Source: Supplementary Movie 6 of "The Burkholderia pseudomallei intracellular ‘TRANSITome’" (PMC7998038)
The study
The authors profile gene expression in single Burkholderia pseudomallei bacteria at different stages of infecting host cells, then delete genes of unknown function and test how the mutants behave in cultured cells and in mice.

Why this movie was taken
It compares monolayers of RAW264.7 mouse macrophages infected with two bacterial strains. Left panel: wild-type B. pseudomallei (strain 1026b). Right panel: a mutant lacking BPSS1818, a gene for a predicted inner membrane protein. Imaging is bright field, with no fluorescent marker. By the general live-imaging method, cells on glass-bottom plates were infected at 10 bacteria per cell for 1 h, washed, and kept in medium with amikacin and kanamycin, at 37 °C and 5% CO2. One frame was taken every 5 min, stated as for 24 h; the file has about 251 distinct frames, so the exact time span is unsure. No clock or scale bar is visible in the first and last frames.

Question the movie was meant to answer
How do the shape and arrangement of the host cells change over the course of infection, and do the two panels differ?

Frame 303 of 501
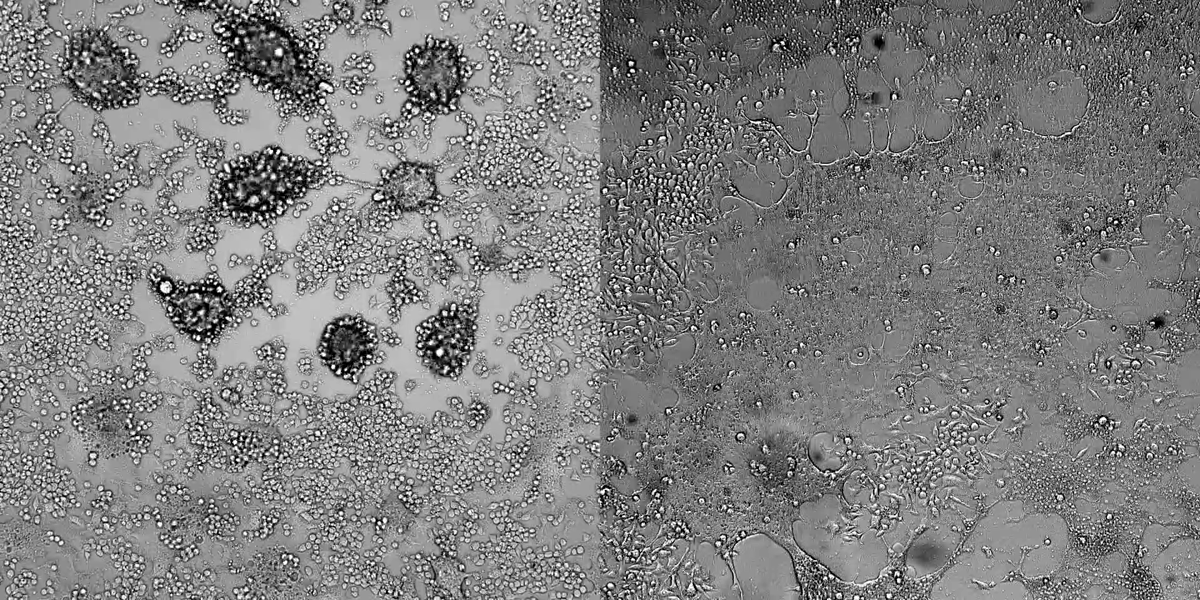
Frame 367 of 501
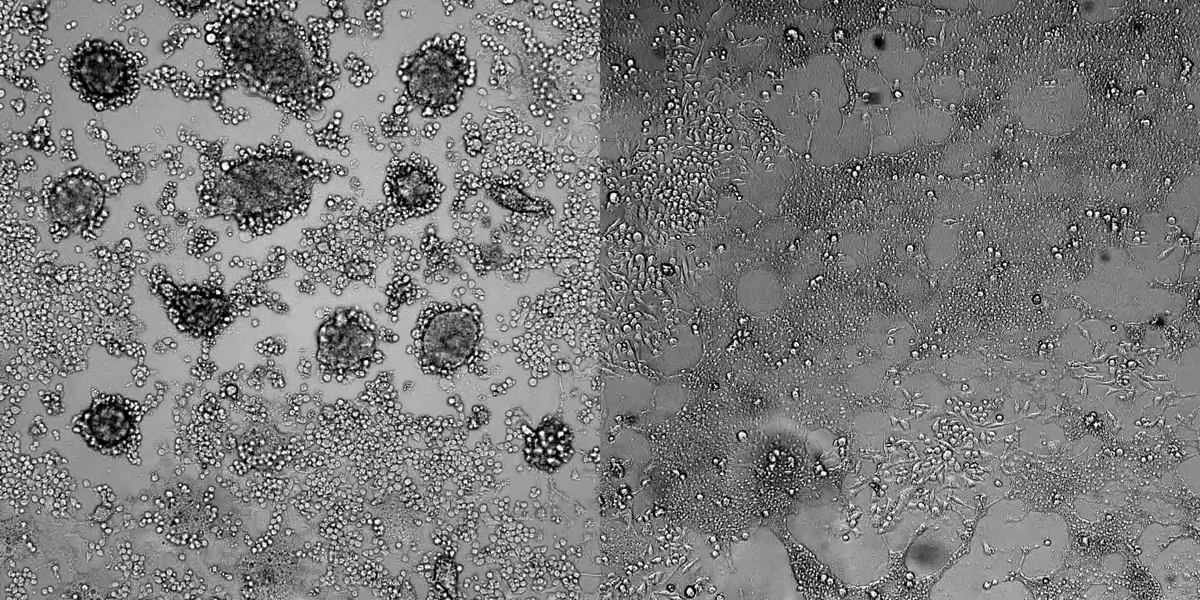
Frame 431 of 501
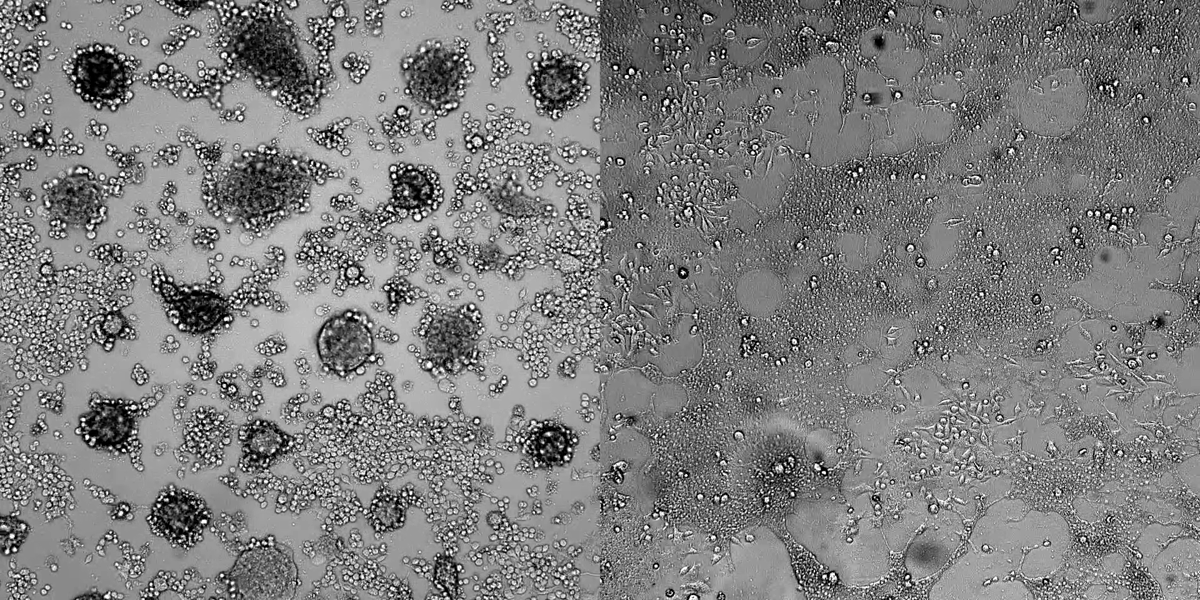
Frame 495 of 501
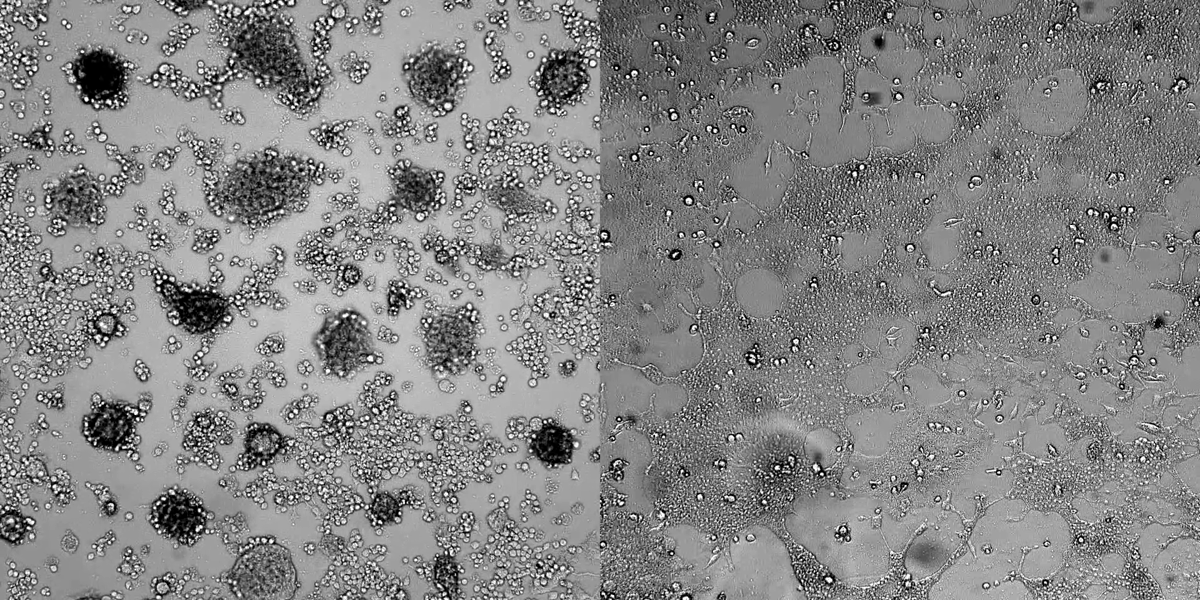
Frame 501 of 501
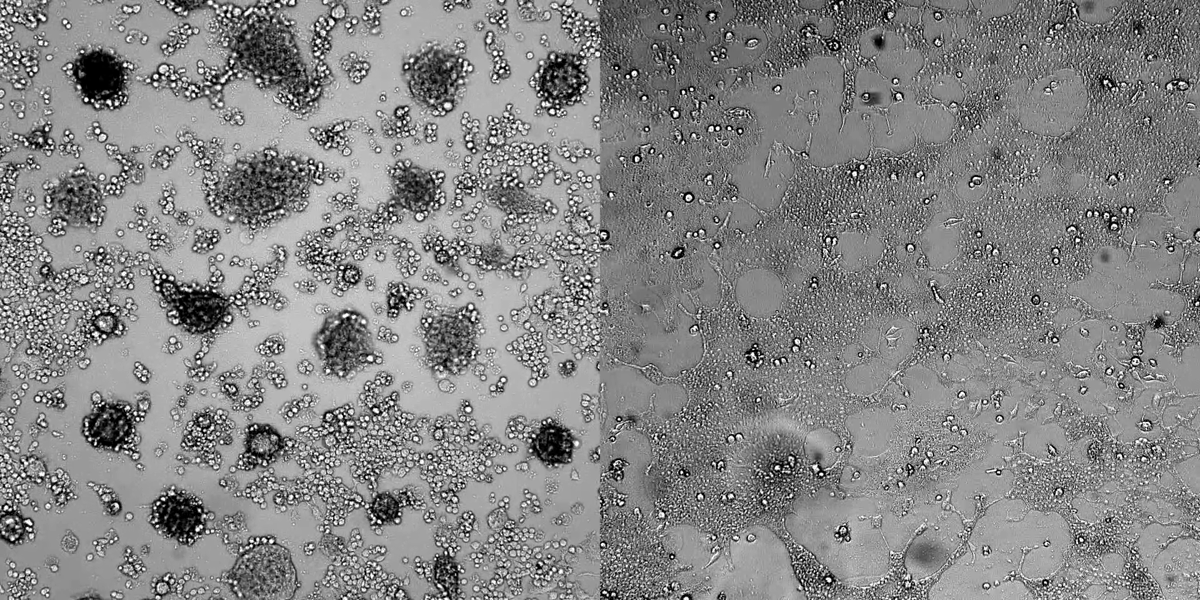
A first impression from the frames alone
Giant cells pale and swell inside a smooth rim, lose the rim, then darken and appear to shrink as granular remnants. Three separate giant cells follow the same order. The central mass pales by about frames 358-386 and is dark and granular by 401-415. The compact ball pales inside a rim until 431 and is granular by 443. The small focus is a pale ring at 458 and granular by 472. Afterwards each looks darker and slightly smaller. An emptied cell might be expected to fade, so the darkening is notable. Inference: water enters through a damaged membrane, the membrane ruptures, soluble contents leave, and the insoluble cytoskeleton, nuclei and bacteria settle into a stable gel. Loss of tension or a change in height could mimic part of this.

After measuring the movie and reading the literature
Some infected giant cells burst, leaving solid remnants
In one field of Burkholderia-infected macrophages, 5 of 17 giant cells turned paler, then lost their smooth outline within about 5-10 minutes and became darker and granular, which looks like ordinary bursting that leaves the solid contents behind, although no membrane or leakage marker was used.

What could not be tested comes first: this is bright field with no leakage dye, cytosolic marker or z-series, and there is no independent repeat. Movie 2's wild-type panel is the same recording, and the mutant panels form no balls. Membrane rupture is therefore an inference.

What is seen is clear in part of the field. Of 17 giant-cell masses tracked, 5 pale and then suddenly lose a smooth rim and turn darker and granular: the three named ones (central 396-400, compact ball 441-443, small focus 465-467), a right-hand ball (373-375) and a left one (391-393). Each darkens by 15-23 grey levels in four file frames, against an SD of 0.4-3 in its own trace, so the change takes about 5-10 min. Drift is negligible and four of the five steps avoid video keyframes.

The rest limits the claim. One mass lost its rim but became brighter. Two are partial: a spindle whose remnant is pale, and a large top mass that darkens without one step. Nine keep their outline to the end; four of those go almost black slowly, and one stays pale. Darkness alone is not a sign of lysis, and some late-rounding cells may simply not have reached the event.

Three details of the first report need changing. Enlargement occurs earlier, about frames 342-362 in five masses but not in M1 or M9, and does not build up to rim loss. Darkening is one step; four of five remnants then brighten. Shrinkage is small, 4-11% in seven of seven granular masses late in the movie, but masses with intact outlines scatter from 16% contraction to 22% expansion, so it is weak evidence.

The best reading is ordinary lysis of very large cells in those five, about 80%; flattening or height change without rupture is the main rival. A remnant that stays visible is expected, since RAW 264.7 cells lose soluble protein but keep organelles when they lyse. Why it darkens is untested.

The source passages, Fig. 3 and Supplementary Figs 4 and 6 show or imply rounding, not this later step. The nearest paper opened filmed focal, synchronised death of B. thailandensis giant cells. What remains new is the optical sequence and its timing in one B. pseudomallei field: a modest new example of a known process.

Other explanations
1. Flattening, loss of tension or height change without rupture (about 17%). For: rim and paling are refractive; M3 has the opposite sign; no z-series. Against: texture nearly frozen afterwards, lasting loss of the rim, no focus change in neighbours. It may add to the intensity change even if rupture is real. 
2. Compression, display scaling or drift (<3%). Against: step in two encodings at different contrast, four steps away from keyframes, drift <=0.1 px. Both encodings derive from one recording. 
3. Gradual condensation explains darkness: fits M1, M9, M13, M14, which blacken slowly with the outline kept, but not the abrupt steps. It shows darkness alone does not mark lysis. 
4. Lytic route (caspase-11/gasdermin D, secondary necrosis, bacterial damage): cannot be told apart here.

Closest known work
Nearest: PMC8262894 (opened, passages): B. thailandensis giant cells in Casp8/Ripk3/Casp1/11-deficient macrophages undergo 'focal, synchronized cell death' in propidium iodide time-lapse. Same: filmed death of Burkholderia giant cells. Differs: species, host cells, hourly images, and the passages read do not describe a paling, rim-loss, granular sequence. Left as new: only that bright-field sequence and its timing in B. pseudomallei RAW264.7 giant cells, 5 of 17 in one field. 
PMC10611922 (opened, passages): pyroptotic cells, including RAW 264.7, lose soluble proteins but keep organelles; no infection giant cells. 
PMC8384103 (opened, passages): SARS-CoV-2 spike syncytia bubble and die lytically on video; GSDME route, no bacteria. 
PMC6994697 (opened, passages): label-free phase imaging, swelling and low density before rupture, steep mass loss at rupture; different cells and optics. 
PMC9754625 (opened, passages): macrophage ballooning sustained when NINJ1 rupture is blocked; single cells. 
PMC9602866 (opened, passages): LDH release via caspase-11/GSDMD in B. pseudomallei-infected RAW264.7; no giant-cell imaging in passages read. 
PMC11695261 (abstract only): pyroptotic corpses crowned with filopodia.

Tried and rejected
Movie 2 as a replicate: same recording. Thresholded area as a precise outline: attached vesicles enter and leave it. My first statement that shrinkage is not specific rested on two controls; with seven outline-keeping masses the granular ones contract more consistently, but control scatter (0.84-1.22) is larger than the effect. Random-position null: contains other collapsing cells (1st and 5th percentiles -27.6 and -22.7, so field-wide drops can exceed the steps), replaced by each mass's own fluctuations. A check failed for memory.

